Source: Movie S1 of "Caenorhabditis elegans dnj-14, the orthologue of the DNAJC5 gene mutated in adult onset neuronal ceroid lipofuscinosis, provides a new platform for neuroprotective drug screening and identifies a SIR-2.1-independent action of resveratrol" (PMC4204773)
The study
The authors study C. elegans carrying mutations in dnj-14, the worm orthologue of human DNAJC5. That gene encodes cysteine string protein, a synaptic chaperone, and is mutated in adult onset neuronal ceroid lipofuscinosis, a neurodegenerative disease. They compare mutants with wild-type worms and use the mutants to test compounds.

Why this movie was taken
It is part of the basic description of the mutant strain. Worms were recorded on NGM agar plates, without drug treatment as far as stated. Two strains are shown one after the other: wild-type Bristol N2 first, then dnj-14(ok237), a deletion removing most of the dnj-14 coding region and extending into the neighbouring gene glit-1. The text suggests young adults, but the exact age is not given. There is no fluorescent marker; bright spots are not signals from a reporter. The background is dark grey in the first frame and green in the last, probably different clips; where the strain changes is not stated. About half the frames are repeats. No clock, frame interval or scale bar is given.

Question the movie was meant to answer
How do worms of each strain move on an agar plate?

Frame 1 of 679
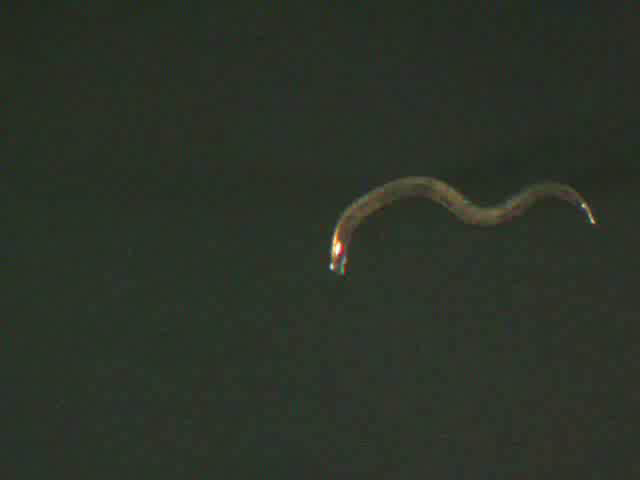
This single worm, wild-type N2 if the stated order holds, carries its body as a smooth sinusoid, the posture of a crawling *C. elegans*. The blunt end is probably the head and the finely tapered end the tail. Three alternating bends lie between them, so muscle is shortened on opposite sides in successive body regions, with the deepest bend toward the head.

From other work, cholinergic motor neurons excite body-wall muscle on one side while GABAergic neurons relax the opposite side. Stretch-sensitive coupling passes each bend along the body. The worm lies on its side, so these dorsal and ventral bends sweep across the agar, where a thin water film presses the body into its groove and turns the travelling wave into thrust. Command interneurons choose forward or backward travel.

Each bend depends on synaptic vesicle release, which DNJ-14 is thought to support by chaperoning presynaptic proteins. The comparison asks whether losing it alters crawling, although ok237 also reaches into *glit-1*, so a difference could not be assigned to *dnj-14* alone.

The even, unkinked curvature suggests coordinated dorsal-ventral drive, but one still posture cannot show speed, direction or whether the wave is moving.

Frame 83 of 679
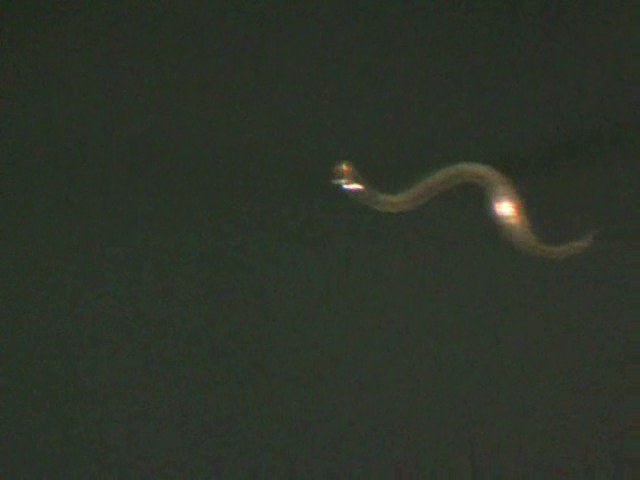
The worm creeps forward briefly and then reverses, so its motor circuit has switched direction. At first the blunt, presumed head end extends by roughly a tenth of a body length and bends sideways while the tapered tail draws in along the body's path. The head then withdraws and the tail leads, adding a new bend as the body follows it for roughly half of its length. The bends stay nearly fixed on the agar as the body slides through them, showing good grip with little slip. Relative to the body, they therefore travel from tail to head. The late shift of the whole waveform away from the tail is probably the plate being repositioned, not renewed forward crawling.

In other work, AVA and related command interneurons drive reversals through A-type motor neurons, while B-type neurons drive forward crawling. That switch probably happened here. The reversal may be spontaneous, as no stimulus is visible. Its smooth, unkinked bends support coordinated neuromuscular transmission in both directions.

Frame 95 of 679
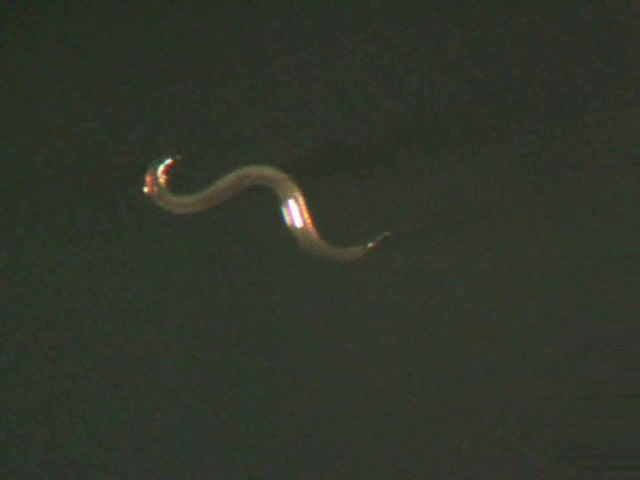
The worm has stopped crawling, and only its head end is still actively bending. The three main body bends keep the same spacing and depth, and the body slides no more than a few percent of its length through its own curves, perhaps slightly forward, so no sustained wave is travelling along the trunk. The large displacement of the whole worm is the plate or field being moved: all the bends shift together, several times faster than the worm crawls, which supports the repositioning inferred earlier. The dark streak beside the worm is probably its own shadow, so it cannot serve as a mark on the agar.

Meanwhile the presumed head goes from a short upturn to a deep hook folded back toward the body. From other work, nerve-ring motor neurons such as SMD and RMD drive head and neck muscles separately from the ventral-cord neurons that drive the trunk, so the head can bend while the body holds its posture. A sharp head bend after a reversal often starts a change of heading, which is a plausible reading here, but an exploratory head swing would look the same. The held trunk curves probably reflect sustained muscle tone plus the grip of the water film.

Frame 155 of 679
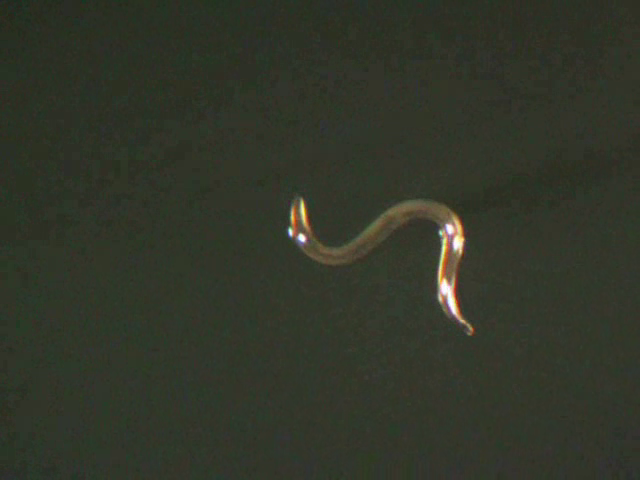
The worm resumes backward crawling, so the earlier stop now looks like a pause within a reversal; the head hook did not lead to a forward turn. After the hook unfolds, the tapered, presumed tail advances and the opposite end withdraws through the body's existing path, covering roughly half to two-thirds of a body length. The tail forms one deep new bend and begins another in the opposite direction, while the older bends stay nearly fixed on the agar. The contraction wave therefore starts near the tail and travels headward with little slip.

In other work, A-type motor neurons can generate backward rhythm themselves, with AVA adjusting their output and proprioception helping to coordinate neighbouring segments. Sustained drive from this circuit probably produces the run. The trailing end finally bends more sharply than the path it follows, as a head with its own motor control could. If the ends were misidentified, however, this would be ordinary forward crawling.

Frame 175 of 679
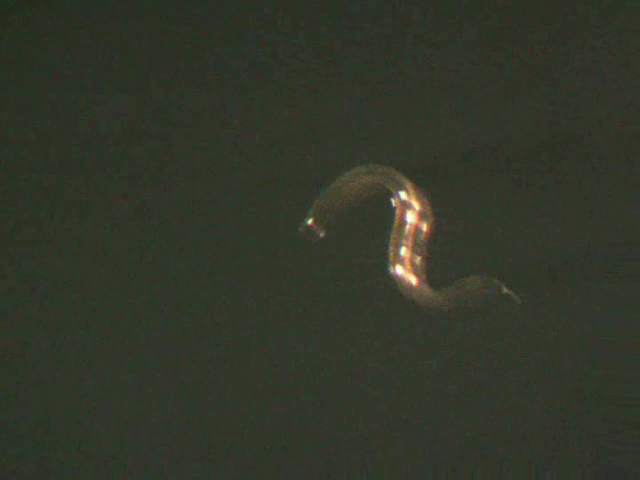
The worm keeps reversing, and one bend is now replaced along its body: the headmost bend is lost at the presumed head as a new one becomes established behind. The tail advances by roughly a quarter of a body length, and the head withdraws by about the same amount, retracing the last curve until it disappears. The large bends between stay fixed on the agar, so shortening and relaxation pass headward through successive muscles with little slip.

The tail tip then flicks toward the opposite side, probably starting the next half-cycle. This matched loss and gain fits sustained A-type motor drive, and the whip-like leading tip strengthens its identification as the tail.

At the end the whole worm shifts with the field, probably another repositioning. The head also curves inward more than its earlier path did, which suggests separate head-muscle control, but motion blur leaves this uncertain. It does not yet show a turn or renewed forward crawling.

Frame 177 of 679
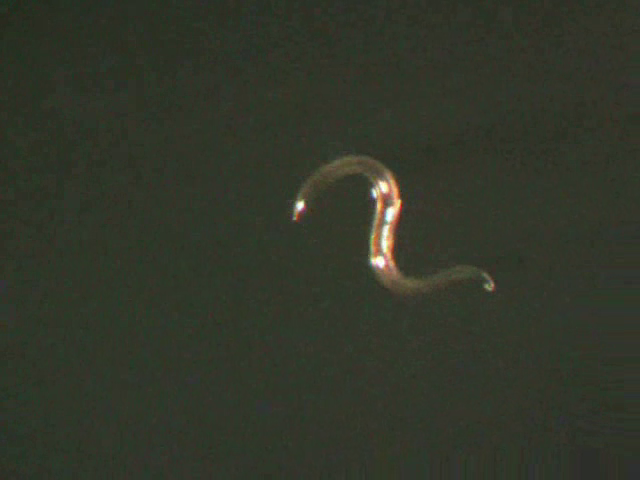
The worm keeps most of its body wave across this very short interval, while probably sliding back by a few percent of its length; blur in the previous frame makes the step hard to size. Both large trunk bends keep their shape and spacing, and nearly all the displacement is shared by the whole animal, as expected if the plate or camera moved.

With the motion blur gone, the inward curve of the presumed head is still there, so it was not just blur. The last few percent of the body turn inward by roughly 50 degrees relative to the straighter path the head was retracing shortly before. Head muscles on the inner side have probably shortened on their own, which in other work is the job of nerve-ring motor neurons such as SMD and RMD.

The fine tip of the presumed tail now forms a small hook, curling further in the direction of its earlier flick. Posterior muscles on the inner side of that curve have probably shortened, consistent with the next half-cycle starting at the tail. A local tip flick, or residual blur in the previous frame, could look the same, and the bend has not yet spread into the trunk.

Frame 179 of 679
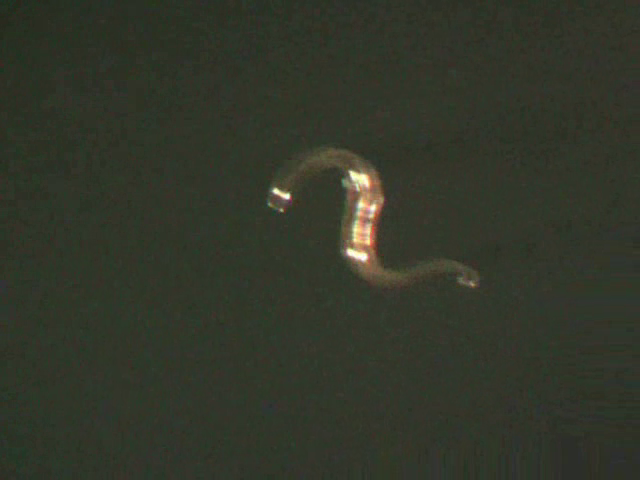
The worm keeps its overall posture, and any further step of the reversal in this very short interval is about one percent of its length, too small to separate from blur. Head, trunk bends and tail are displaced together by nearly the same amount, with no bend gained at the tail or lost at the head, so this is mostly movement of the plate or camera. The sideways smear comes from the same movement and makes the presumed head look squared off, so its width and fine angle cannot be read as muscle action.

The tail tip still curls the same way, which makes the hook less likely to be only a blur effect, though its depth is uncertain here. Posterior muscles on the inner side are probably still shortened. The curl has not spread into the trunk, so whether it begins the next headward wave remains open.

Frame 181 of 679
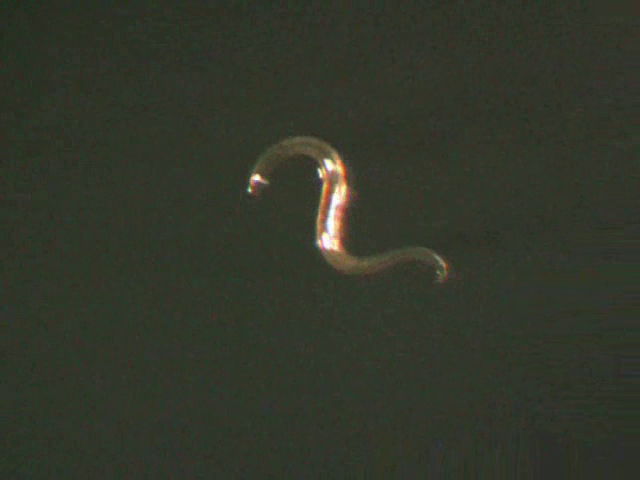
The worm slides backward by a small step, about two percent of its length, while most of its displacement is again plate or camera movement shared by head, trunk and tail. Over this and the previous interval together, the presumed head has withdrawn by about three percent and the tail has advanced to match, so the reversal is continuing slowly.

The tail shows it best. With less blur, its hook resolves as a smooth, rounded curve continuous with the posterior body, and the tip points more steeply toward the inner side. This makes an imaging artefact unlikely as the source of the hook, although part of its apparent deepening may come from the sharper image. Posterior muscles on the inner side have probably shortened while the opposite side relaxed, which fits the next half-cycle of a reversal beginning at the leading tail. The trunk has not yet taken up the bend, so a local tail flick remains possible.

The head is narrow again, confirming that its earlier squared shape was smear.

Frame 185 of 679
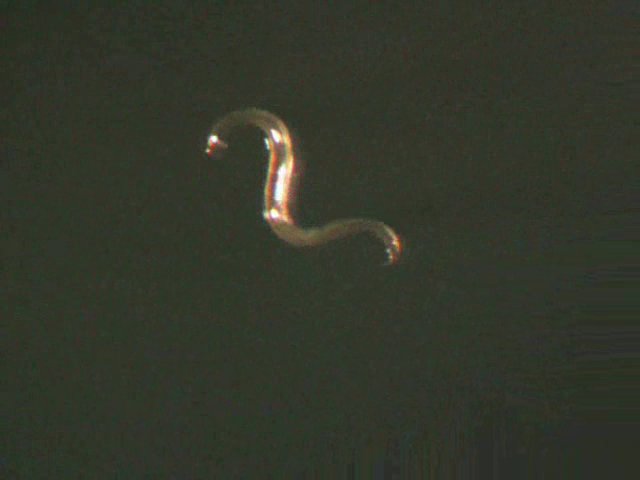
The worm keeps crawling backward: its tail pushes further into the hook while its presumed head withdraws along the existing curve. Most of the displacement is still the plate or camera moving, but once the shift shared by the trunk is discounted, the two ends move by similar small amounts, only a few percent of body length. The trunk bends keep their places relative to one another, so the body is again sliding through its curves with little slip.

The tail hook is now longer and deeper, and its curvature extends beyond the tip into the posterior body, about a quarter of the animal. This favours the next half-cycle of the reversal over an isolated tail flick. Inner-side posterior muscles are probably shortening in sequence under continuing A-type motor drive, as the opposite side relaxes. The new bend has not yet reached mid-body.

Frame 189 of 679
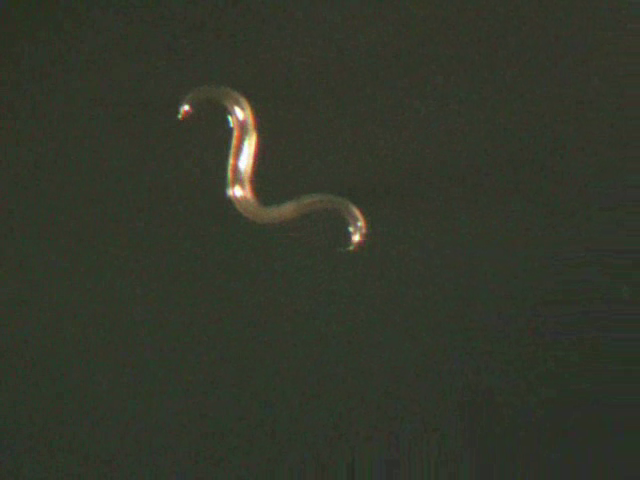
The worm continues its reversal with another small step. The presumed head withdraws along its curve and shortens the headmost bend, while the tail pushes further into its hook. Most of the displacement is again the plate or camera. Relative to the trunk, the head retreats by roughly 4-5% of body length and the tail advances by perhaps half that, though its thin tip is hard to place. The trunk bends keep their spacing, consistent with sliding through them with little slip. The highlights there are surface reflections that stay with the bends, so only the ends reveal the sliding.

The hook now occupies a longer stretch of posterior body, with its fine tip pointing back inward. This strengthens the reading of a growing half-wave over a tail flick. Inner-side muscles are probably being recruited progressively headward while the opposite side relaxes, under continued A-type drive. The new bend has not yet reached mid-body, and neither end shows a switch to forward crawling.

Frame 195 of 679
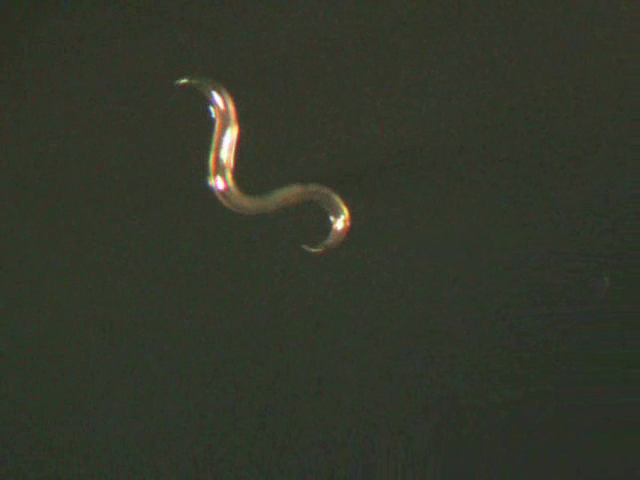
The worm reverses smoothly, with matched movement at its two ends: relative to the trunk, the presumed head withdraws and the tail advances by roughly 8-9% of body length each. The head retraces its old curve gradually, leaving the headmost bend much shorter, while the middle bends hold their relative positions. This close match strengthens the case for sliding with little slip.

The tail now draws a nearly semicircular path. It curves in the same direction as the adjoining posterior body, so hook and posterior body form a single half-wave over roughly the last third of the animal. This makes an isolated tip flick unlikely. Inner-side muscles are probably still contracting while the opposite side stays relaxed. No opposite bend has appeared at the tip, so the next switch of active side is still to come.

The presumed head now looks pointed too, so the end assignment, and with it the call of reversal, remains provisional.

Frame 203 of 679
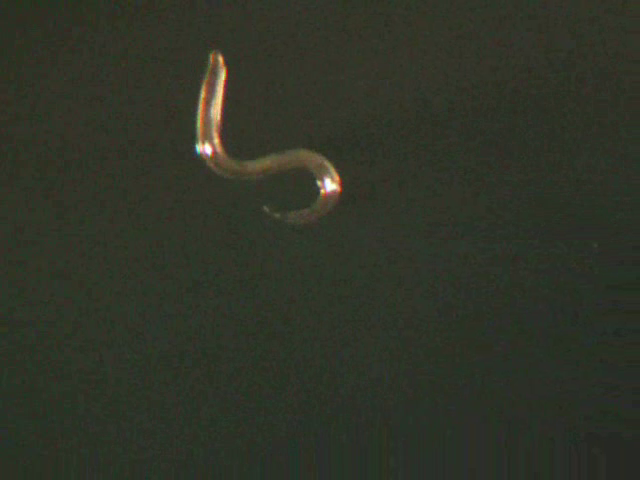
The worm keeps reversing and has now drawn its presumed head out of the headmost bend, so the front of the body lies nearly straight. With plate or camera movement discounted, the head withdraws and the tail advances by about 10-12% of body length each. The older trunk bends keep their relative positions, again showing little slip.

The tail half-wave now takes in nearly the rear half of the animal, so the bend first seen as a tip hook has reached about mid-body. This fits inner-side muscles being recruited progressively headward under sustained A-type drive, with GABAergic relaxation of the opposite side. The tip continues the same curve without a clear opposite bend, so the next switch of active side is not yet visible.

The withdrawing end now looks blunt and rounded against the fine opposite tip. Its pointed look in the last note was probably uneven lighting, which strengthens the head assignment and the call of reversal.

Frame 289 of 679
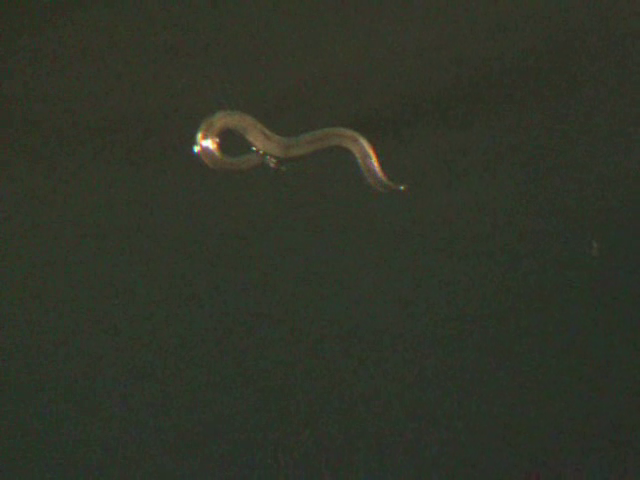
The worm ends its reversal and turns sharply into forward crawling, an omega-like turn. The tail first advances slightly further, then stalls and withdraws. Meanwhile the head end curls until it meets mid-body, slides along or over it, and emerges roughly opposite to its former heading. The body follows for about half a length or more through a loop that stays nearly fixed on the agar, and the tail leaves its old curve. New alternating bends form behind the head, so the wave now runs from head to tail with little slip.

In other work, the RIV and SMD head motor neurons are implicated in starting such deep, usually ventral bends, and tyramine reduces GABA release from VD neurons, which lets ventral muscle contract fully (PMC3614513). AVB and B-type motor neurons then support forward travel. That sequence probably operates here, although the ventral side cannot be identified. No stimulus is visible, so the turn may be spontaneous reorientation; a turn after such a long reversal fits other work, where long reversals tend to end in omega turns (PMC3614513).

A reversal followed by this turn strengthens the head assignment, though the leading tip still sometimes looks pointed.

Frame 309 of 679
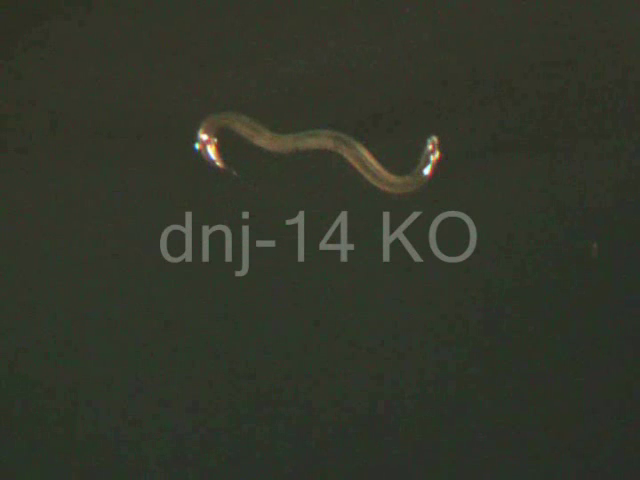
The worm keeps crawling forward out of its turn and forms the next head bend, opposite in direction to the one behind it. The leading end advances by roughly 15% of body length and curls into a rounded hook, while the trailing end withdraws by a similar amount. The two trunk bends stay nearly fixed on the agar, so the wave passes tailward with little slip. Head motor neurons probably set each new bend, which B-type motor neurons then pass back through stretch-sensitive coupling.

The tail cuts slightly inside its old loop instead of retracing it, perhaps because this thin end is pulled straight rather than held in its groove. Its whip-like tip trails a blunter leading end, strengthening the head assignment.

A "dnj-14 KO" caption now fades in over this same worm, with no cut visible here. It may name this animal or announce the next clip, so the N2 identity assumed earlier is uncertain and no strain difference can be read yet.

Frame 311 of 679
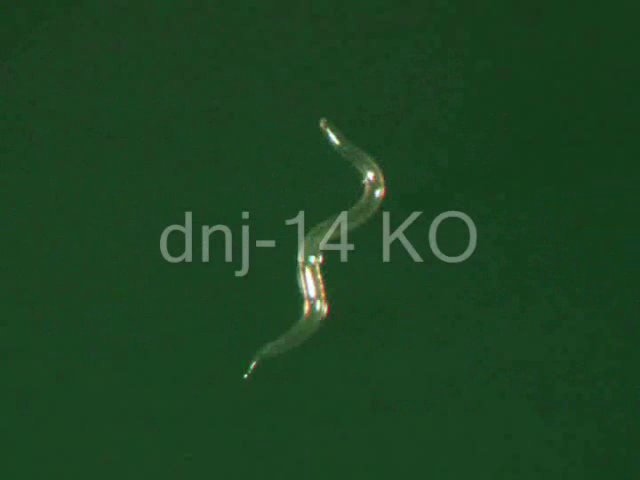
A different animal is now on view: posture, lighting and background all change at a cut, and the caption stays on, so this is the *dnj-14(ok237)* worm. The last note's doubt can be set aside: the caption was probably announcing this clip, and the earlier animal was N2.

The mutant holds three alternating bends, so its muscles still shorten on opposite sides in successive regions. Its rounded end is probably the head and its finely tapered end the tail. The curves are not coiled or limp, which argues against a gross failure of neuromuscular transmission.

In mice, cysteine string protein works with Hsc70 to keep SNAP-25 able to form SNARE complexes, and mice lacking it start near normal and decline progressively, whereas most flies lacking it die during development (PMC4447612). Near-normal posture in a young mutant worm would therefore fit the milder, mouse-like pattern. One posture cannot show speed, direction or wave timing, so no movement difference from N2 can be read yet.

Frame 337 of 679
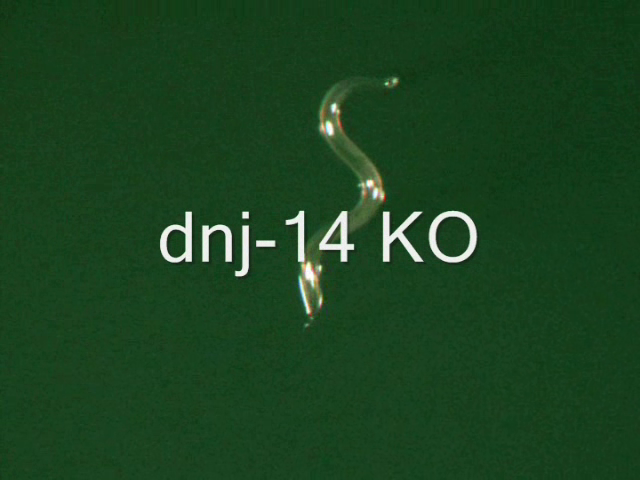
The *dnj-14* mutant crawls forward steadily and with good coordination. Its rounded, presumed head advances along a curve by about a quarter of its body length and swings to the side, adding one new bend. The fine tail withdraws by a similar amount along its old path until the rearmost bend has nearly gone. The bends between stay almost fixed on the agar, so contraction passes tailward with little slip. Leading with the rounded end supports the head assignment.

Head motor neurons probably set the new bend, and B-type motor neurons relay it through stretch-sensitive coupling. The smooth alternation implies that enough acetylcholine and GABA release remains to shorten one side while the other relaxes. Other chaperones or residual SNARE function could sustain this, but the movie cannot tell which.

This pattern resembles N2's forward crawling, so no gross motor defect appears yet. A subtler or age-dependent deficit remains possible, and speeds cannot be compared safely across clips of unknown timing, with one animal each.

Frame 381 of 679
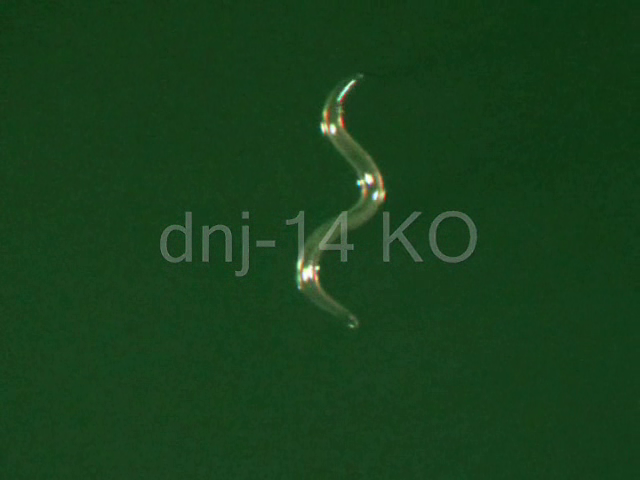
The *dnj-14* mutant stops its forward run and reverses within one continuous body wave. It first continues along its former heading by about a tenth of its length, the leading head hooking into a new bend while the tail is drawn in. The trunk then holds almost still while the head keeps the hook and shifts it slightly. The worm then slides back: the head withdraws and loses the hook, while the tail advances by a similar amount, roughly a sixth of body length. The tail takes a new sideways path, deepening the last bend, and the middle bends stay nearly fixed, so grip remains good.

The tail tip looks rounded as it curls, but the posterior body behind it is the thinner end, and the fine whip seen at this end earlier supports the original head assignment. Drive therefore probably shifted from B-type to A-type motor circuits, with their command interneurons. The prompt, unkinked switch suggests that synapses without DNJ-14 can still support changes of direction, as N2 showed, though subtler deficits remain possible.

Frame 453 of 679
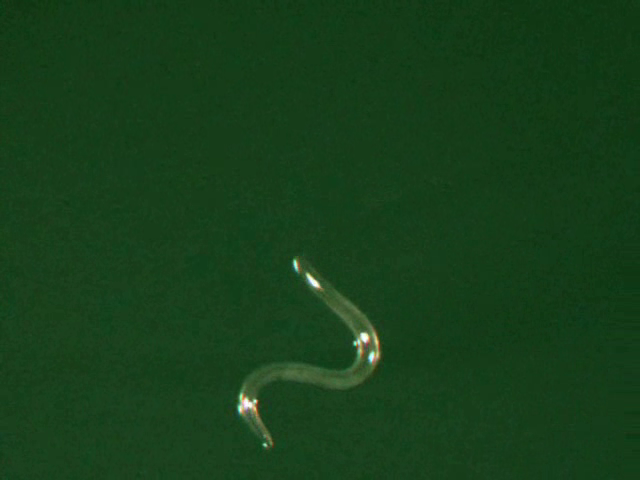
The *dnj-14* mutant sustains a smooth reversal, covering roughly 70% of its body length without a clear pause or switch. The leading tail lays down one new bend and then another in the opposite direction, while the head withdraws through the old bends, losing them in turn. Each bend stays nearly fixed on the agar as the body slides through it, so grip remains good. The first new bend is deep enough to carry the path sideways before the tip hooks back, a gradual course change that keeps the wave intact.

The wave starts at the tail and travels headward, as in N2's reversal, which fits A-type motor neurons acting as local oscillators for backward crawling in other work (PMC5780044). Repeated switching between sides implies that cholinergic excitation and GABAergic relaxation can still be sustained over successive half-cycles without DNJ-14, though this does not exclude reduced release.

The whip-like leading tip and the thicker, blunter trailing end support the head and tail assignment, although shifting highlights sometimes make either tip look rounded.

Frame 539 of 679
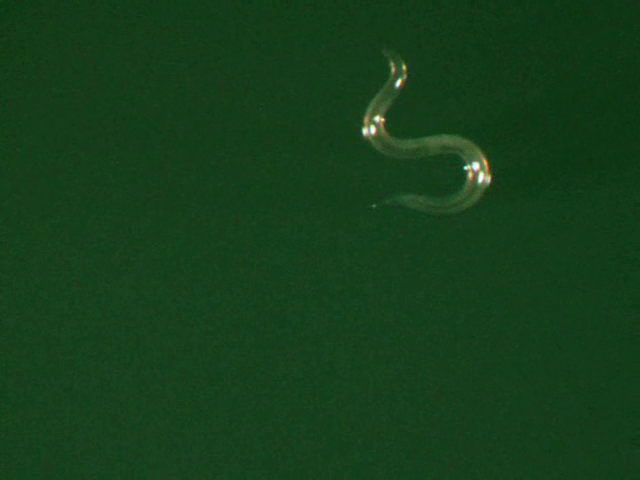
The *dnj-14* mutant ends its reversal, bends its head deeply and then crawls forward, so its direction has switched. The tail first advances a little further, by under a tenth of a body length, and stops. Most of the early displacement is shared by the whole body, so it is plate or camera movement. While the trunk bends hold, the head goes from nearly straight to a deep hook, turning by roughly 100 degrees without touching the body. It then unhooks, bends the opposite way and leads, adding a further bend at its tip as the body slides forward by more than a third of its length. The tail withdraws through its old curve, quickest late on, and the large middle bend stays fixed, so grip remains good.

A stationary trunk with one actively bending end fits head muscles working under their own motor neurons, and supports this end being the head. Reversal, deep head bend and forward run form the same order as N2's reorientation, but without the closed loop of an omega turn. Command drive probably shifted from A- to B-type motor circuits. Switching without kinks or coiling suggests that synapses lacking DNJ-14 can still restore the alternating rhythm both ways, though subtle or age-dependent deficits remain possible.

